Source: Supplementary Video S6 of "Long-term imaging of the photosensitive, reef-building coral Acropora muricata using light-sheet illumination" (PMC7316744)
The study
The authors build a wide light-sheet microscope, illuminating from the side and detecting from above, to film small living colonies of Acropora muricata, and compare different levels of blue excitation light.

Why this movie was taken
To follow one polyp in a colony fragment while the 488 nm excitation is changed from low (9.2 mW/cm2) to high (59.7 mW/cm2) irradiance. The time of the switch is not stated. The fragment had been moved from the main aquarium to the observation vessel before imaging. No dye or transgene is used: green is coral tissue autofluorescence, magenta is chlorophyll autofluorescence of the symbiotic algae (zooxanthellae) living in the tissue. Single merged view; repeated z-stacks are imaged continuously. A corallite is the cup-shaped skeletal cover around a single polyp. The printed clock runs from 0.0 to 6.5 h over 199 frames. Scale not stated.

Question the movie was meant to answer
Does the polyp's shape or position change during imaging, when, and does its behaviour differ between the two light levels?

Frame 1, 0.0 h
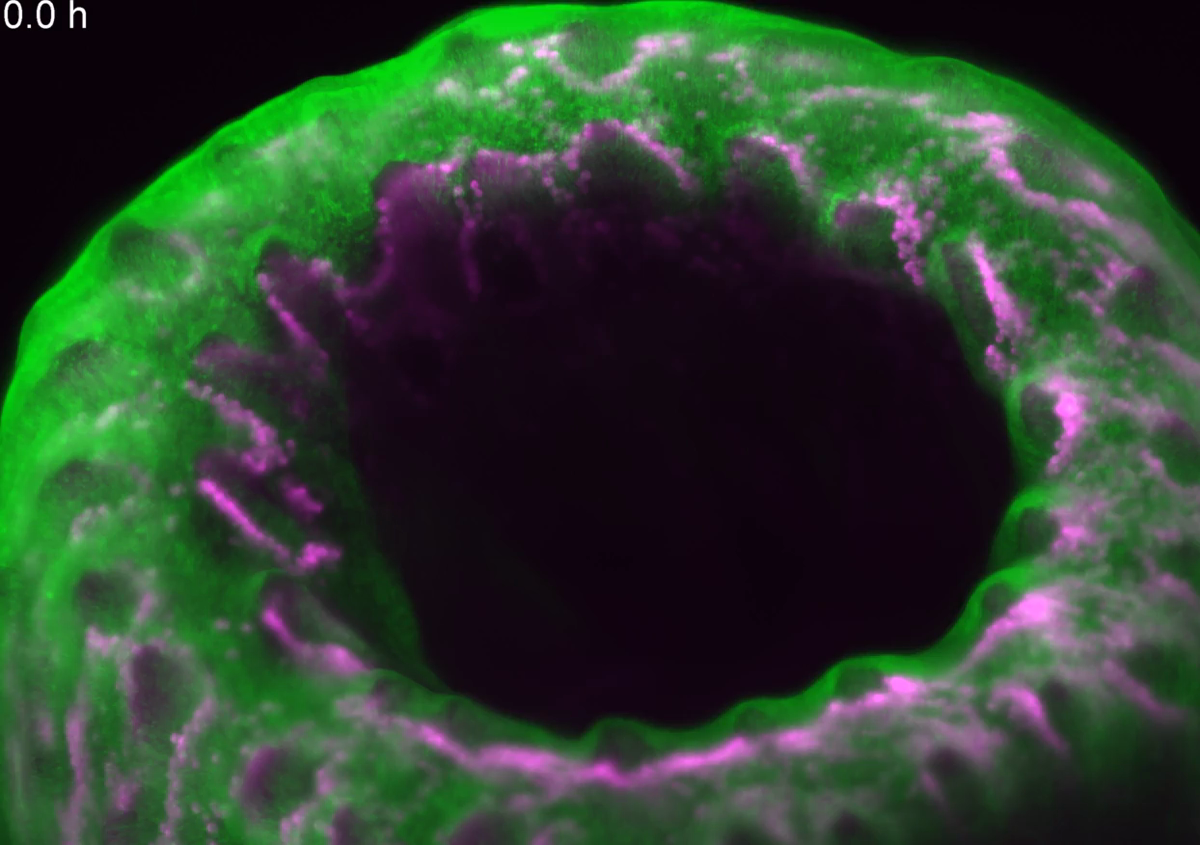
The polyp is withdrawn into its corallite at the start: living tissue drapes the wall and rim of the cup, but no tentacles or oral disc show in the opening. The dark centre does not mean the cup is empty, because side illumination may be blocked by the skeletal wall and the polyp could sit below its reach.

The coral's own autofluorescence, probably largely GFP-like proteins, outlines the host tissue. Chlorophyll marks the zooxanthellae, which in corals live inside gastrodermal cells and feed the host photosynthate. Here they gather in beaded rows and lines around the rim and down the inner wall, some beads probably being single algae. The dark, regularly spaced bumps they border are probably skeletal projections under thin tissue.

In other corals, a polyp extends by filling its gastrovascular cavity with water, which stiffens the body and tentacles against muscle tone; it retracts when longitudinal muscles contract and water leaves. Retraction protects soft tissue, and strong blue light, which also drives the algae's photosynthesis, can trigger it.

The experiment asks whether stronger excitation changes this behaviour. Withdrawal at the outset may reflect handling during the recent transfer, so early recovery must be separated from any response to light.

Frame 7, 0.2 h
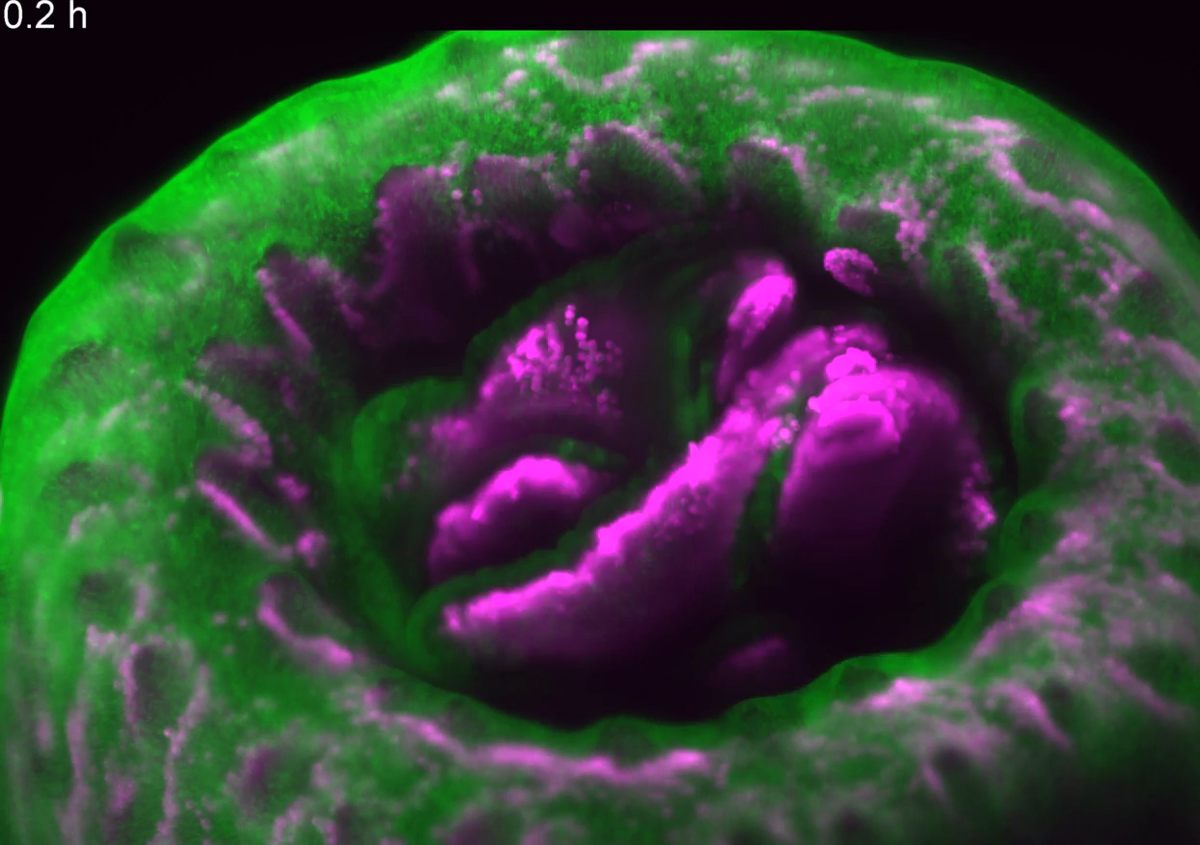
The polyp is rising out of its corallite: within about 12 minutes the empty-looking cup fills with swollen, algae-packed lobes, probably tentacles and folds of the upper body. This confirms that the animal was sitting below view. The first lobes emerge beside one wall, pull back slightly, then advance again as more appear across the opening, so the extension is halting. The rim keeps its shape, which makes this movement of the polyp and not of the fragment.

The likely driver is water entering the gastrovascular cavity while the retractor muscles relax, with brief contractions causing the setback; neither is visible directly. Along the lobes, chlorophyll beads lie beneath a thin, dim, algae-free margin, as expected for gastrodermis holding the zooxanthellae under a clear epidermis.

The polyp extends while being imaged, so the excitation at this stage does not prevent opening. Recovery from the transfer is a plausible cause, but one opening cannot exclude spontaneous cycling. Each stack takes roughly two minutes, so fast bending may distort lobe shapes.

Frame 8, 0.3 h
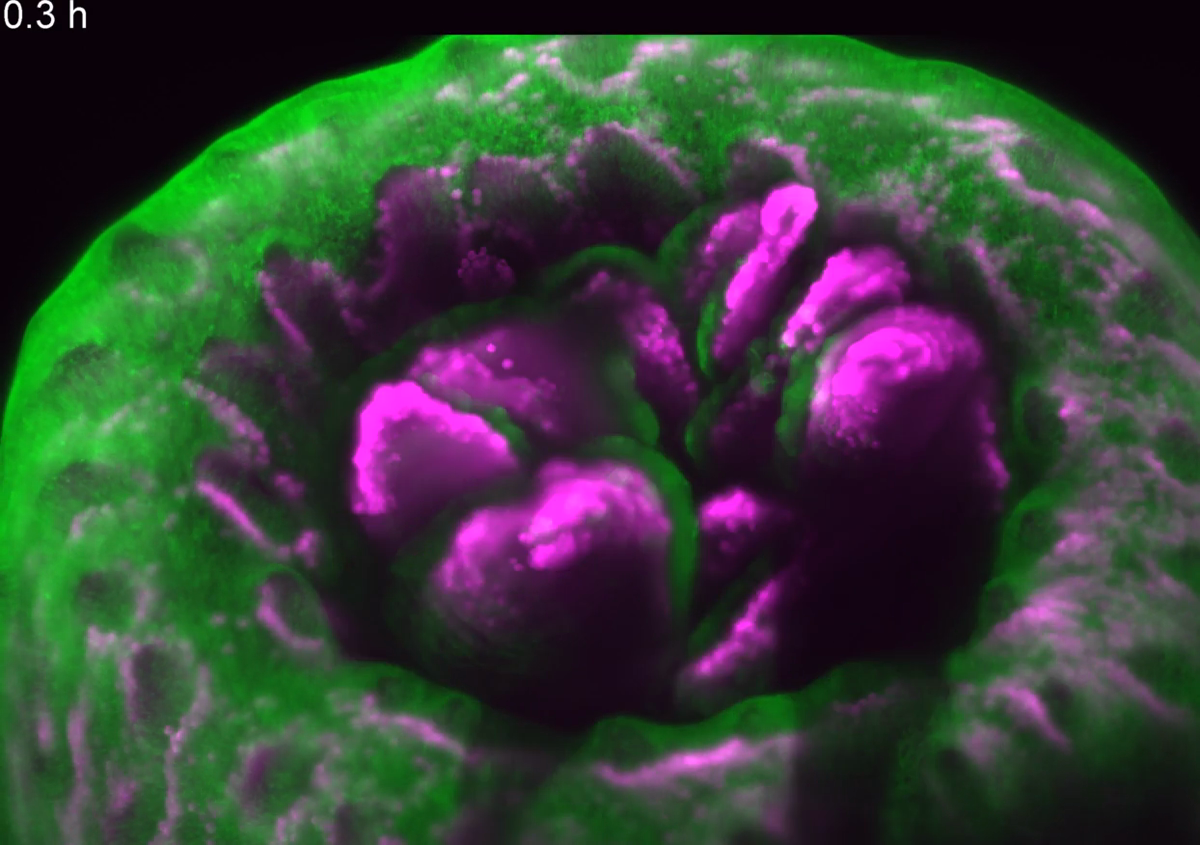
The polyp keeps expanding and its crown is opening. Within one stack interval, about two minutes, the overlapping folds give way to plump, separate lobes set around a shared centre, some rounded and some finger-like, and one finger now reaches toward the far rim. This arrangement makes most of them likely to be tentacles. The long lobe that lay across the cup is no longer recognisable, so it has probably swung upright or been hidden as its neighbours filled.

Continued filling from the gastrovascular cavity would explain the rounding, since tentacles are hollow outgrowths of it. Because the change is so quick, the water was probably already inside the body. The algae-free margin is now a clear band around several lobes, which supports the reading of epidermis over zooxanthella-bearing gastrodermis.

Part of the near rim has darkened in both host and chlorophyll signal, most simply because the raised tentacles block the light sheet. Nothing in this interval suggests a withdrawal response to the light.

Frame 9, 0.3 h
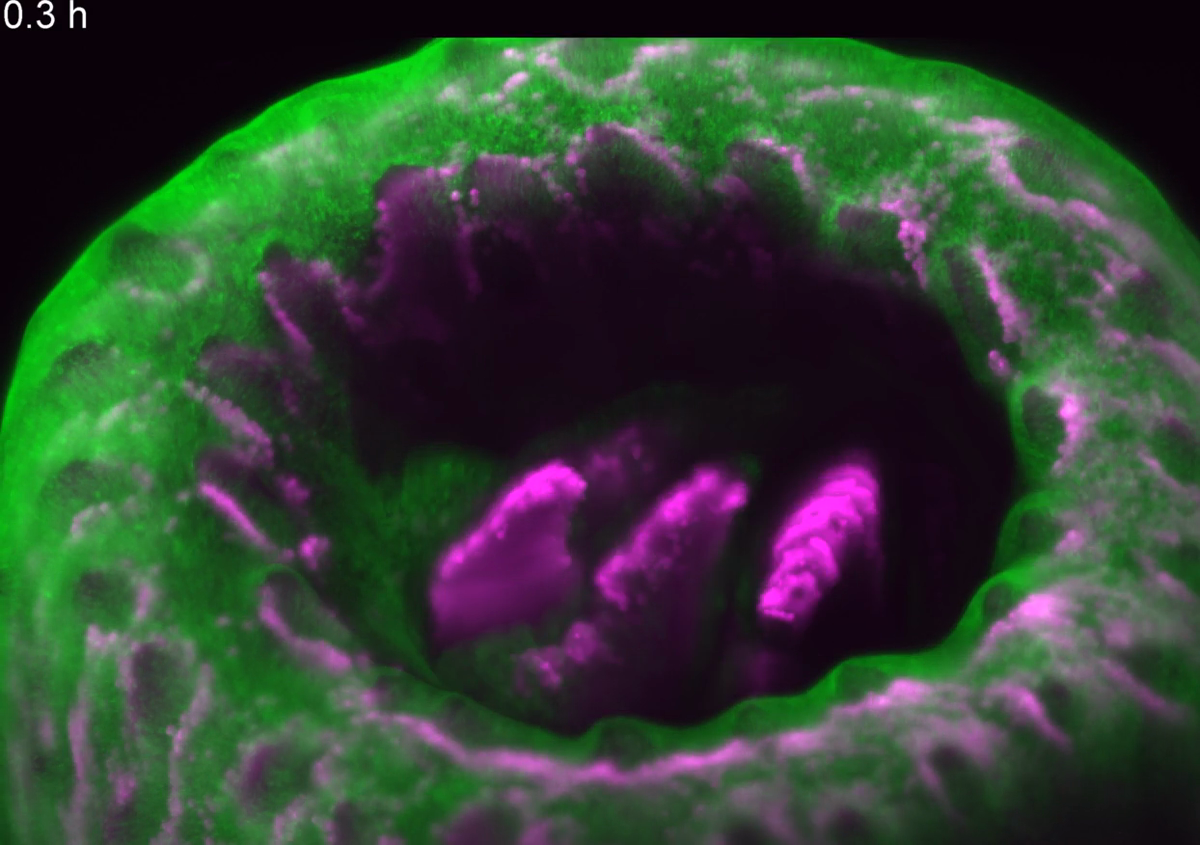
The polyp has abruptly pulled most of its crown back into the corallite. Within a single stack interval, roughly two minutes, the plump lobes filling the cup are gone, and three narrower, algae-packed lobes, probably tentacles, remain against the near wall, leaning the same way. The rest probably sank below the light sheet's reach, as at the start.

Withdrawal this fast fits contraction of the longitudinal retractor muscles, forcing water out of the gastrovascular cavity; neither is visible directly. The stacked crescents along one remaining lobe could be contraction folds, but may equally record it moving while the stack was acquired.

The near rim regains host and chlorophyll signal as the crown drops, supporting the earlier reading that raised tentacles were shading it.

Opening is therefore not a steady recovery from transfer. Light, residual disturbance or spontaneous contraction could each have triggered this, and the unknown switch time prevents attributing it to stronger excitation.

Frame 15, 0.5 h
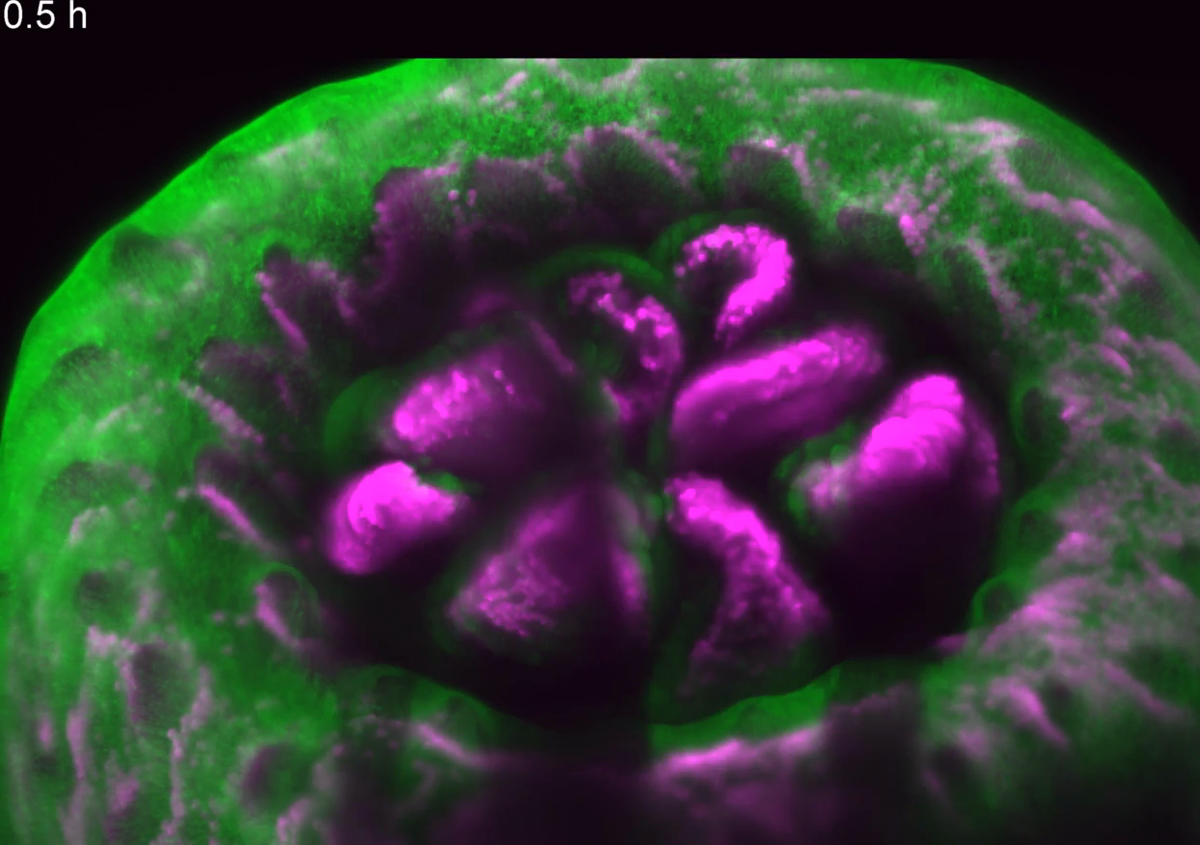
The polyp is cycling between partial withdrawal and extension. Over about six minutes the tentacles regrow in number and length, reaching across the cup with algae-free tips. They then drop back within one stack interval to a few lobes against the near wall, much like the last withdrawal. By the next stack the crown is open again: about eight plump lobes stand around a shared centre, where the mouth probably lies, though it is not resolved.

This last reopening, in roughly two minutes, is as abrupt as the withdrawals. Ciliary pumping of new seawater is probably too slow to account for it alone; relaxing muscles may let water held deeper in the body refill the tentacles, or the crown may have dipped below the light sheet without emptying much.

Dark bands return on the near rim, again consistent with shading by the raised crown. Prompt reopening argues against a sustained protective retraction, but repeated brief contractions could still be spontaneous or provoked by light or transfer.

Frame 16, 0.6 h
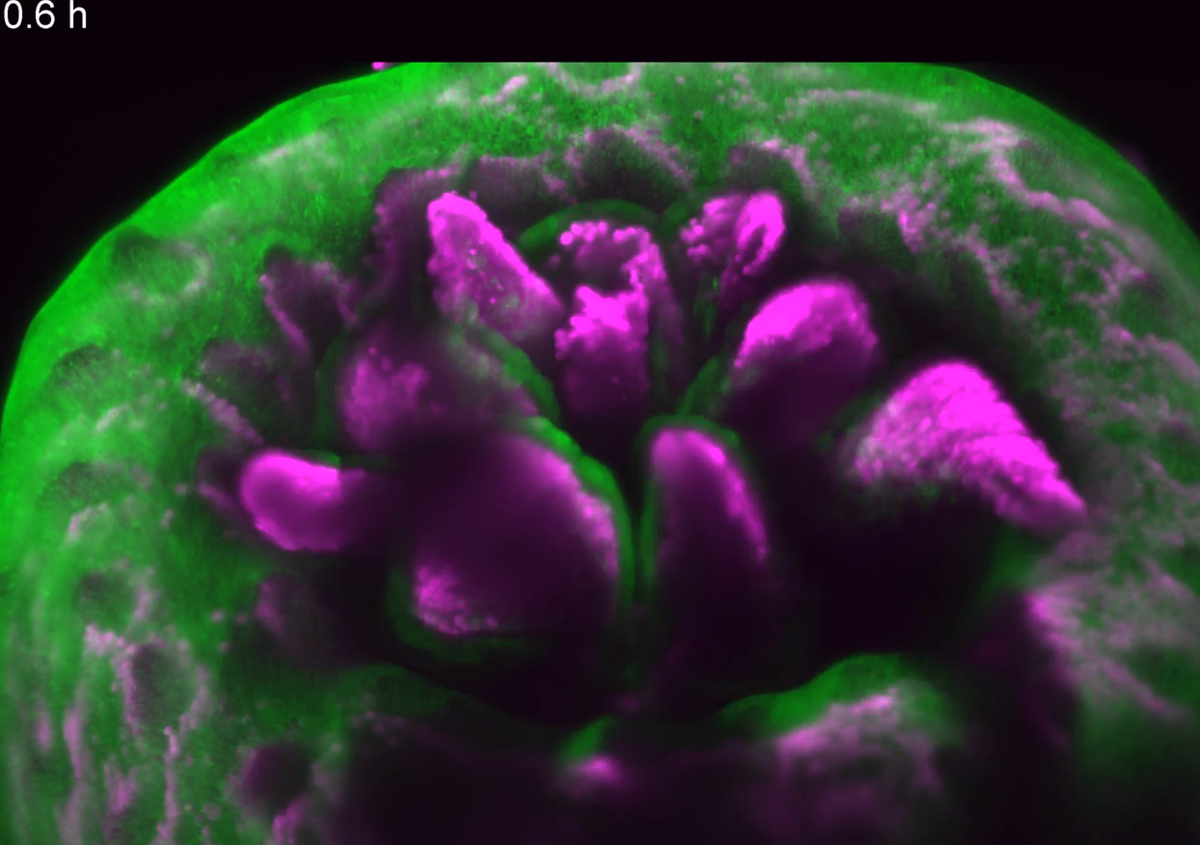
The polyp has not withdrawn again. It keeps inflating, and its crown now fills more of the corallite. Within one stack interval, a little over two minutes, a finger-like tentacle has appeared against the far wall, others lean outward toward the rim, and two near lobes have swollen until their margins almost touch. About nine or ten lobes are distinguishable; *Acropora* polyps typically have twelve tentacles, so some may still be hidden.

Continued filling from the gastrovascular cavity, with the retractor muscles relaxed, would explain both the swelling and the crowding. The algae-free margin is sharpest where the two near lobes meet, again fitting epidermis over zooxanthella-bearing gastrodermis. Their broad dark interiors could be water-filled lumen, but the light sheet may simply not reach that deep, so weak chlorophyll there does not show algal loss.

The near rim has darkened further, consistent with a taller crown shading it. Extension resuming while imaging continues weakens the case for a sustained light-avoidance response at this stage.

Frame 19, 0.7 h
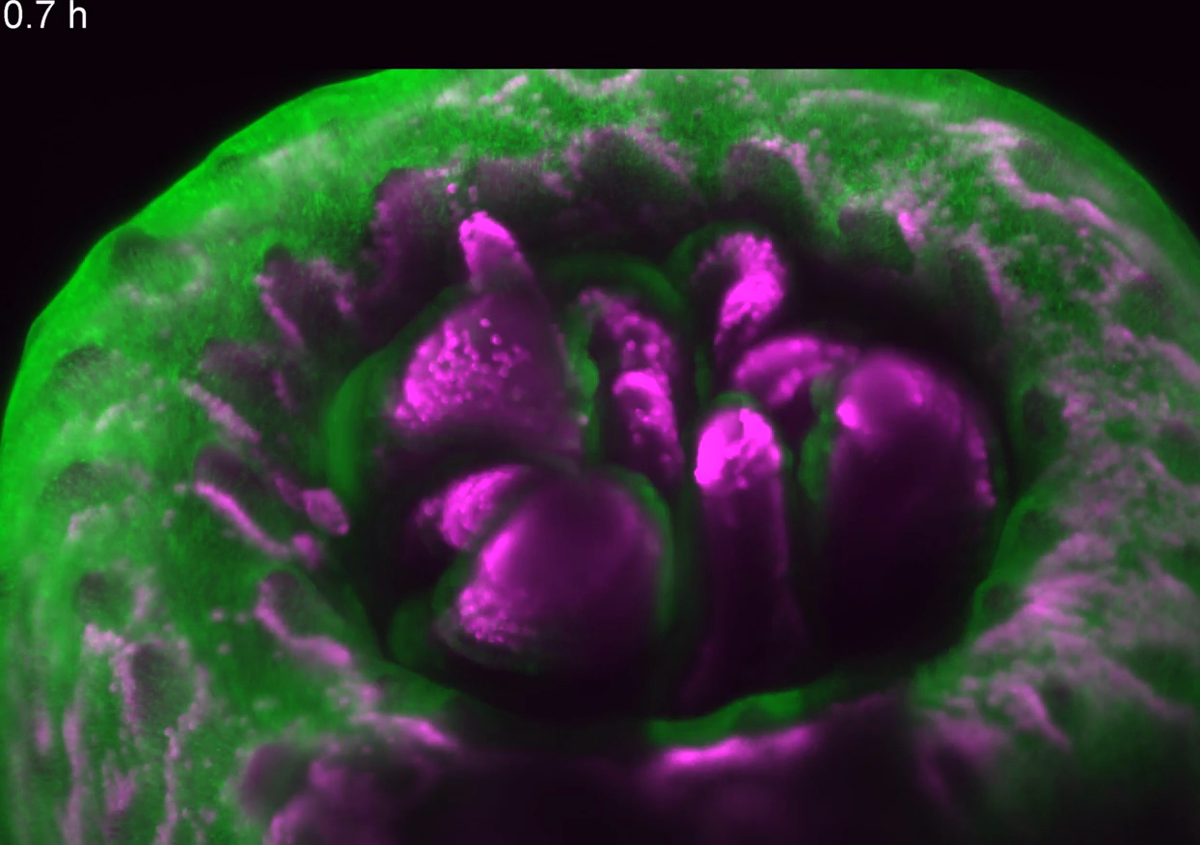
The polyp has stopped spreading and drawn its crown inward without withdrawing. Within the first stack interval, the finger leaning over one wall pulls back beside its neighbours, while the tentacle opposite, whose tip had reached the rim, begins swinging upright and rounds into a plump dome. The crown then sways partly back toward the far wall and in again, so the tentacles are still being repositioned.

Because most lobes stay swollen, the polyp probably bends its tentacles by uneven contraction of their muscles around retained water, rather than emptying its gastrovascular cavity. A slight shortening of the body could also narrow the crown.

The fold-like bands on the swinging tentacle fade as it rounds, which fits either relaxing contraction folds or reduced motion during the stack. The side walls regain host and chlorophyll signal as the tentacles leave them, again supporting shading.

This is a partial, reversible adjustment, and light need not have caused it: the polyp remains open under continued excitation.

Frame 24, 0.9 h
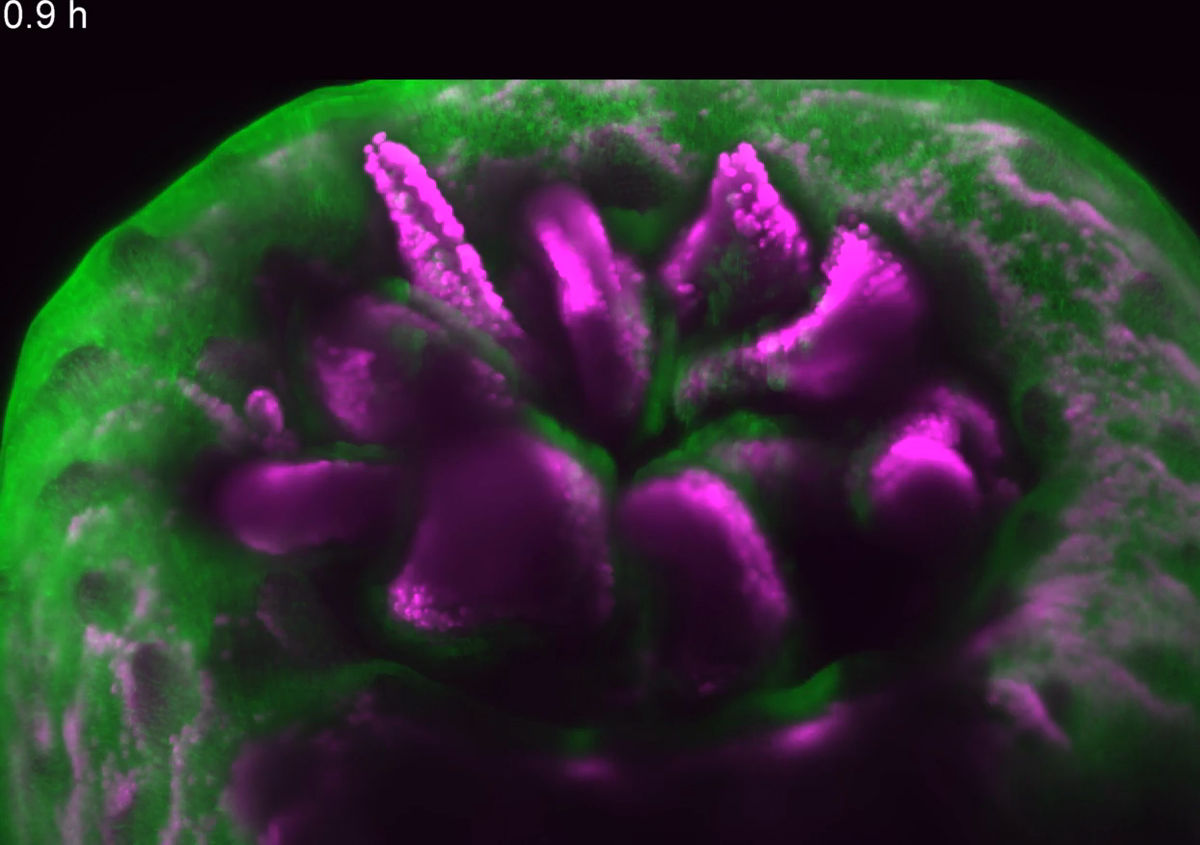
The polyp contracts slightly, then opens into its widest crown so far. For about four minutes the tentacles mostly sway, one swelling beside the wall. Over the next four they shorten and gather inward, and the near rim partly regains signal. Then, within one stack interval, they splay outward, several reaching the far rim, and their bases converge on a small central gap where the mouth probably lies, though no opening is resolved.

Such a rapid rebound fits retractor muscles relaxing while water already held in the body refills the tentacles, with muscles nearer the mouth perhaps helping to spread the crown; neither is visible. On one slender tentacle, chlorophyll beads line both sides up to its tip, as expected for zooxanthella-bearing gastrodermis around a hollow core.

A spread crown exposes more algae to light and more surface for gas exchange and prey capture. Reopening wider under continued excitation suggests that the preceding contraction was a brief pulse, possibly spontaneous, and not sustained light avoidance.

